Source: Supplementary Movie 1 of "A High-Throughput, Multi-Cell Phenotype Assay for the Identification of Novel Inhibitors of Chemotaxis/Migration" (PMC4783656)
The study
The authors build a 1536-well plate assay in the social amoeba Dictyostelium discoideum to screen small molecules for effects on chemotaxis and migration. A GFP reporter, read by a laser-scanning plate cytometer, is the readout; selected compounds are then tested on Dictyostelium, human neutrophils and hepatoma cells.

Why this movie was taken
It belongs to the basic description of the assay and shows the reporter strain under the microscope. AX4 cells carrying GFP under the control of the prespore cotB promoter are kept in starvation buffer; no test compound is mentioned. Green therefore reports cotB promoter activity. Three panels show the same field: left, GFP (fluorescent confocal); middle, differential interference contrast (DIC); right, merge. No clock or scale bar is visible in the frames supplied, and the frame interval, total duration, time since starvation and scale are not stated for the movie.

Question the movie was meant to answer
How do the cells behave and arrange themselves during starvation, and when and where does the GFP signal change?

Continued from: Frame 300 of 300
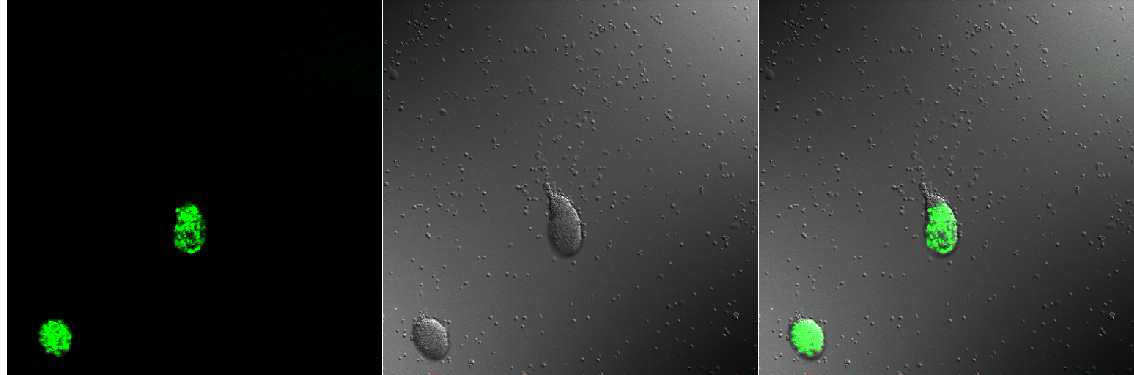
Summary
Starved Dictyostelium amoebae aggregate, and some of the packed cells then enter the prespore programme. In other work, relayed cAMP guides chemotaxis, adhesion holds streams together, and cAMP signalling with cell contact induces prespore genes; none of these signals is imaged here. At frame 1 the central mound is fed by branched streams without cotB-GFP above background, while the compact mound already holds faint expressing cells. Streams drain and partly disperse; a side stream breaks near frame 18, yet its outer front still docks on the trunk by frame 32. By frame 38 the central mound has a small expressing group; by frame 80 its fork is gone and a single trunk is shortening. Expression fills much of the body by frame 118, and recruitment nearly stalls by frame 170. A neck group lights up in place from about frame 126, is bridged to the body along one flank by frame 170 and joined on both by frame 221; signal enters the base of the tapered point by frame 298. The compact mound keeps its size but brightens to the end, while its cells flow together in one direction, slowing more than fivefold. Neither mound forms a tip. Real times are unknown.

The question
The movie answers partly. Cells gather through streams into compact mounds, though many amoebae remain solitary (frames 1, 80, 170). CotB-GFP appears essentially only inside packed aggregates: first as scattered cells, then as a dense mosaic, reaching the neck later than the body (frames 38, 80, 118, 222, 298). Streams and solitary cells stay dark apart from near-threshold specks at the neck. The location and order are clear within these two aggregates, but onset in the compact mound precedes filming. Hours since starvation are unavailable, and GFP synthesis and maturation delay the readout. Late brightness is underestimated where the display saturates. Cause is also unresolved: contact, cAMP and time since joining all vary together.

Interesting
First, the compact mound's expressing cells stream across its short axis, at first by about a third of a cell width per frame, while its outline stays fixed. This resembles the rotational movement described in other mounds (PMC9623536), here probably rolling about the long axis, with the return path outside the confocal plane. The directed flow and its slowing are clear; the rolling geometry is a guess. Z-stacks with tracked nuclei and a cAMP sensor would test it, since rotating cAMP waves occur in loose mounds (PMC6345914).

Second, the neck expresses late and the extreme point stays dark to the end. A delay clock starting when each cell joins could explain the neck, whose group grows in place; expressing body cells also creep toward it. The point might instead hold prestalk cells or lie out of focus. I am confident of the pattern, unsure of the cause. Tracking nuclei with a prestalk reporter such as ecmA would help.

Third, many amoebae never join, including cells shed by the streams. They may be non-aggregating "loners", a state described elsewhere (PMC4184345), or simply cut off from the signal. Their persistence is clear; their state is unknown. Supplying cAMP pulses or a cAMP-filled micropipette and imaging a cAMP sensor would show whether they can respond.

